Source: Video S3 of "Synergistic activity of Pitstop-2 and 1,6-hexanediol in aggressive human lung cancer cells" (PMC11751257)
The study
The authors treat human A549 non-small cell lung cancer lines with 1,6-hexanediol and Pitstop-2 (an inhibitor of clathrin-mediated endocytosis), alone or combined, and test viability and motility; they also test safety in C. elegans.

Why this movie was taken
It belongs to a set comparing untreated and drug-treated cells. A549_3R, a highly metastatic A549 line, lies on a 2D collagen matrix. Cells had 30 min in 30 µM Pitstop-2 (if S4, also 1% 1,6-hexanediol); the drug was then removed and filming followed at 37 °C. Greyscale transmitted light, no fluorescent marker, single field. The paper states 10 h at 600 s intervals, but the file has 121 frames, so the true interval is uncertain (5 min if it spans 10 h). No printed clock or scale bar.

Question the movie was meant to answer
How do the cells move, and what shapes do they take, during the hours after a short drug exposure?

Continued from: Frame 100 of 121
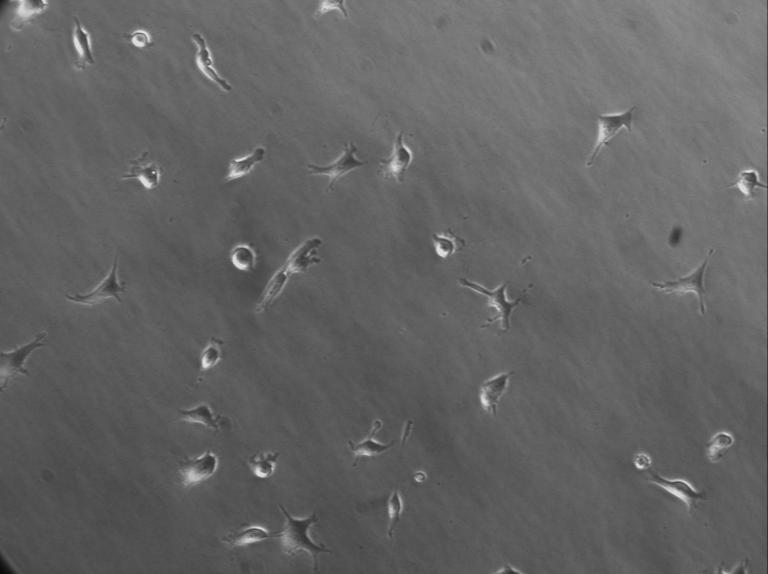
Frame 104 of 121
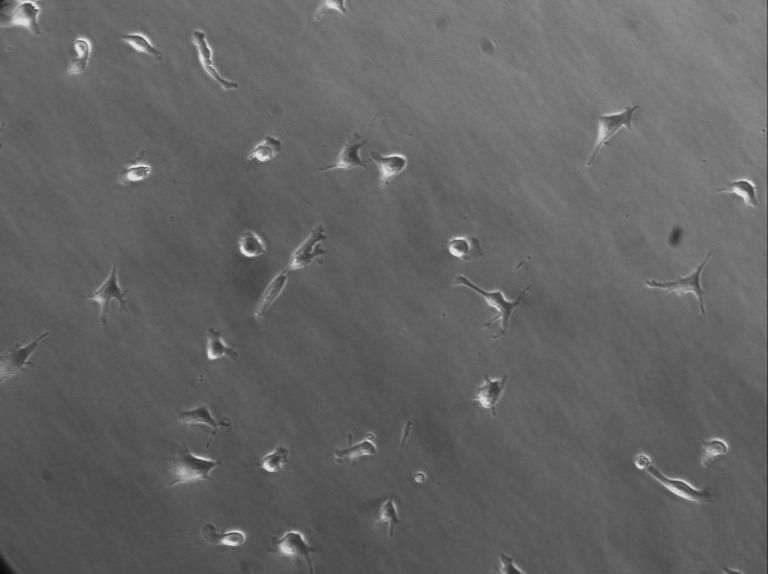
The cells continue to change grip independently, and the cluster left of centre supports the reading of two cells sliding apart: each now tapers to a shared point contact rather than a waist. The sphere beside them stays round through frame 103, then becomes slightly angular. That may be early respreading, but it does not yet exclude mitosis.

In the lower-left pair, the star-shaped cell pulls in its arms from frame 102 and is a rounded body by frame 104, its contact with its partner lost. Actomyosin recoil after adhesion release fits, leaving the partner with a lobed end. At upper left, two neighbours swap states: the small round cell flattens into a spindle within about three frames, while the spindle beside it contracts into a rounded body with a tail.

The skirted round cell shifts steadily by less than about a body width, its thin edge staying ahead. This strengthens the case for a brief polarised step, probably because its lamellipodium has stopped circling long enough to pull the body forward.

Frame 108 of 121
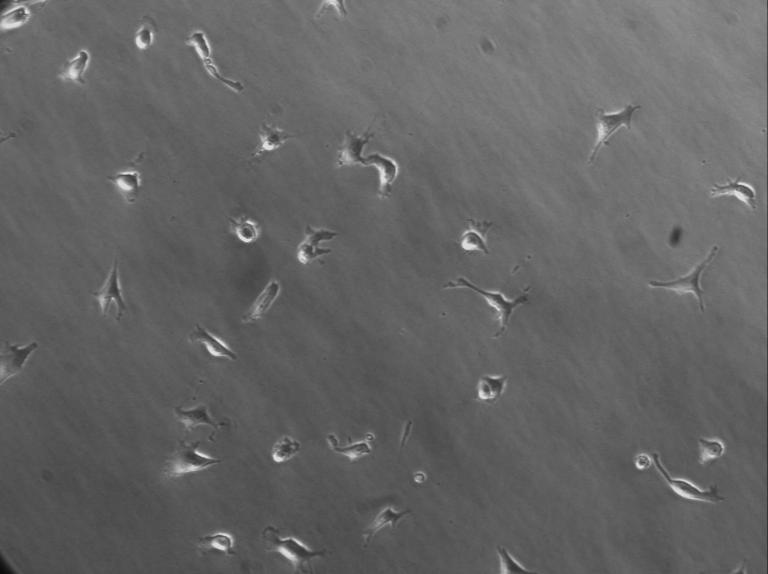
The cells pull one contact to breaking point, and the cluster left of centre shows how contraction completes a separation. Its two tapered cells stay joined by a thin neck through frame 106, then are apart at frame 107. The upper cell's rear rounds up at once while its forked front holds, as expected if actomyosin tension recoils into a released end. The lower cell keeps its length. The sphere beside them drifts slightly and puts out short projections without splitting, which favours early respreading over mitosis.

Other changes remain reversible. The small spindle at upper left, only recently flattened, is compact again by frame 108, whereas the rounded body of the lower-left pair respreads into several arms from frame 105. The cell above the branched one turns its thin edge upward into a spiky fan, so its protrusive front reorients again. At lower right, a spindle's tip swings off a small round body that stays put, so the two are separable, though the body's identity remains unclear.

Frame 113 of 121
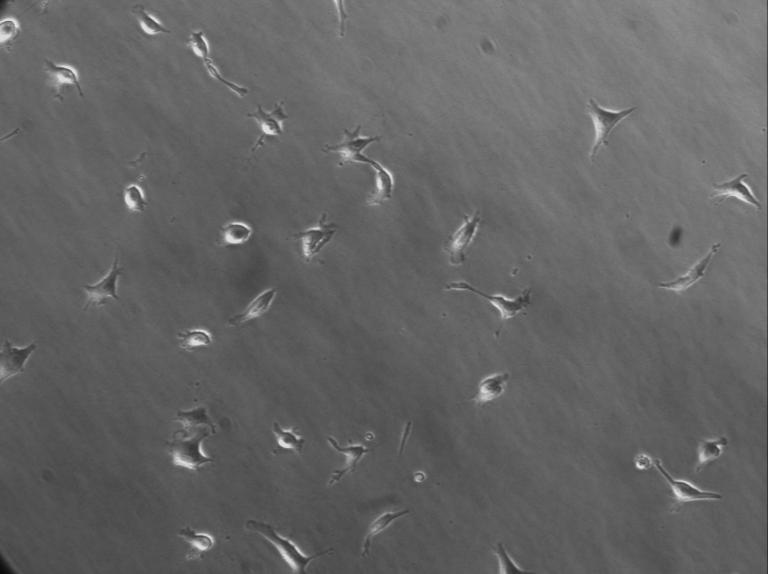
The cells let go of old anchors and convert the release into a change of position or axis. Left of the sphere, a cell with several spikes rounds up by frame 110 and moves away, leaving a small speck on the collagen that marks its last attachment, probably torn membrane. The fainter streak beyond it is older residue that has lain there since early in the film. The spindle at the lower edge of the cluster snaps at one end between frames 109 and 110, and its body is drawn toward the other, ruffled end, so contraction again shifts the cell.

The sphere weakens my earlier reading: it loses its short projections by frame 110 and becomes a smooth oval without splitting, so neither respreading nor mitosis is supported yet. Its forked neighbour fills the gap between its prongs and flattens, so that rear rounding was brief.

The cell above the branched one lengthens along its fan's axis from frame 111, turning a moving edge into a definite axis. The blebbed lower cell grows spikes, and the right-hand three-armed cell drops one arm to become a spindle.

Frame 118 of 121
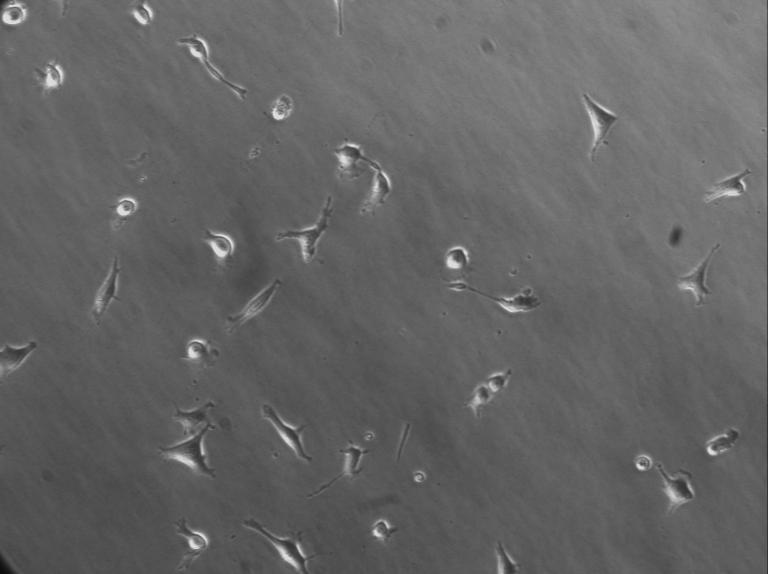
The cells keep trading hold for tension, and one now seems to leave part of its tail behind. Below the upper-left spindle, a spiky cell thins its tail through frame 117. At frame 118 its body is a compact, granular-looking oval, with a small clump left where the tail tip was. Recoil after the tail tore would fit, but the texture could be blebbing or early death; respreading would decide. The branched cell shows the milder form: its body retreats and the arm thins to a long thread from about frame 114, yet the tip stays anchored and joined.

The smooth oval left of centre grows a process from frame 116 and becomes teardrop-shaped, now favouring respreading over mitosis. The cell above the branched one folds up at frame 115 and is round by frame 118, so the axis I called definite was short-lived.

Right of centre, the cell that earlier failed to divide splits its outline again into two lobes at frame 114, with a sharp cleft and a tapered outer end on each. It does not round up first, so a new mitosis is unlikely; two nuclei bulging in one constricted body, or daughters that never fully parted, fit better. The spiky lower cell, meanwhile, extends into a spindle.

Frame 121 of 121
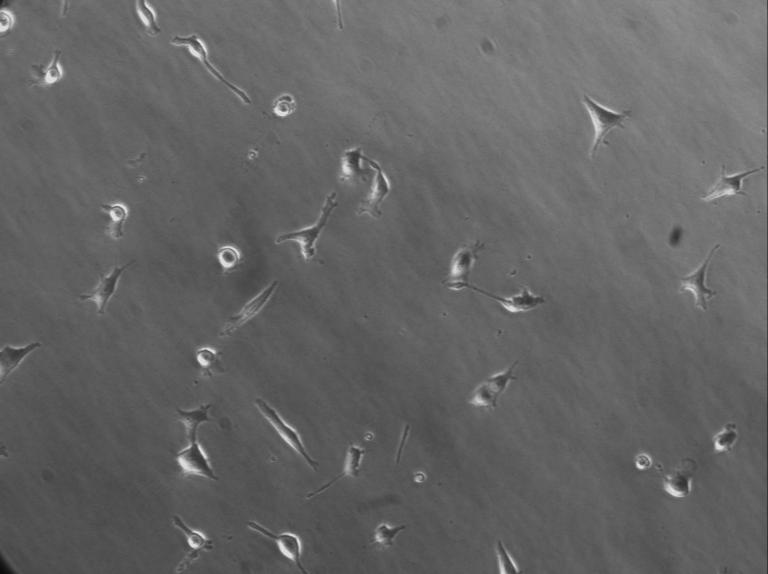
The cells are still exchanging grip for contraction when filming ends. In the lower-left pair, the three-cornered cell gives up its outer corner from frame 120 and draws away from its neighbour, yet a narrow neck still joins them, probably because their contact holds while collagen adhesions release. At lower right, the spiky cell collapses by frame 120 into a rounded body with a thin rim.

The folded cell above the branched one elongates at frame 120 and has a fan-like edge by frame 121, so its rounding was brief. The two-lobed cell right of centre loses its sharp cleft again by frames 120 to 121 and broadens toward one tapered outline, so a second completed split is not seen, as expected if the lobes share one body. The teardrop cell loses its process and rounds again, so my respreading reading did not last; its state is unresolved. The granular oval at upper left has not respread, leaving early death possible.

Overall, most cells visibly remodel throughout but travel little; this film alone cannot attribute that to the drug.

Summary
These lung cancer cells move by balancing actin-driven protrusion and collagen adhesion against actomyosin contraction. At frame 1 many are compact, but by frame 36 (about 3 h at 5 min per frame, or 6 h at 10 min) more are spindle-shaped or branched. Spread forms remain common at frame 121, although some cells are round in every part of the movie. Individual cells switch repeatedly. Adhesions often fail within one or two frames and the cell recoils, probably under stored tension, while spreading is usually slower. Axes form and are lost, as in the branched cell right of centre, and contacts form and break without giving neighbours a common shape. In the cluster left of centre, two overlapping neighbours slide apart and part at frame 107. One cell rounds at frame 17, cleaves at frame 24 and then loses its furrow by about frame 35, so its division fails. One compact cell passes a thin protruding edge round its rim lap after lap before it takes a step. Rounding is often reversible, so it does not by itself mean death. The granular oval at upper left had not recovered by the end and may be dying.

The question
The movie answers the descriptive question. After washout the cells crawl mostly singly, with modest, poorly persistent displacement, and alternate between spheres, spindles, fans and multi-armed shapes. Frames 1, 36, 73, 100 and 121 show this variety, frames 38–43 show rear retraction moving a cell's centre, and frames 100–104 show a brief polarised step. File order makes this the Pitstop-2-alone film, and 5 min per frame is the likelier interval: the untreated film has half as many frames for 10 h, and this cell takes 7 to 8 frames from rounding to cleavage against about 3 of the 10-min frames there. On that timing the typical net shift in 2 h is 15–17 pixels, about two thirds of a rounded cell's width, against 14–16 in the untreated field (11–13 here if the interval is 10 min). So no clear slowing is seen, but this is one field each, without scale bars and with automatic outlines. Recovery would fit other work in which Pitstop-2 reversibly arrested lamellipodia through Rac1 and motility returned on washout (PMC10354767). The movie cannot show whether endocytosis was still inhibited.

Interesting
1. The only clear division attempt among roughly 30 cells fails: a furrow forms at frame 24, regresses by about frame 35, and the cell respreads as one body, with two lobes reappearing at frames 114–119. I am fairly confident of the regression, not of its cause. Untreated cells in the companion film round, cleave and keep two daughters. In other cells Pitstop-2 stalls metaphase (PMC3567983) and loss of the clathrin adaptor epsin impairs cytokinesis (PMC4161027), but one cell may fail by chance. Count completed and failed cleavages with a chromatin marker in each condition.

2. A thin edge circles one rounded cell: one way near frames 38–46, the other way to about frame 60, then about three laps from frame 69 to 101, the first two of about nine frames each, before the cell shifts. It is probably an actin wave that moves the cell only when it stops circling. Circulating blebs are the alternative; live imaging of F-actin and membrane, plus Arp2/3 or Rac1 inhibition, could separate them.

3. Cells keep or leave anchored tips. The branched cell's tip looks severed at frame 67 but stays tied by a thread and is refilled by frame 100, whereas a distal bar near the lower spindles outlasts its cell's retreat (frames 82–121). Threads to anchored tips also occur in the untreated film, so they need not reflect blocked integrin turnover. Compare residue counts between conditions, using membrane and integrin labels.

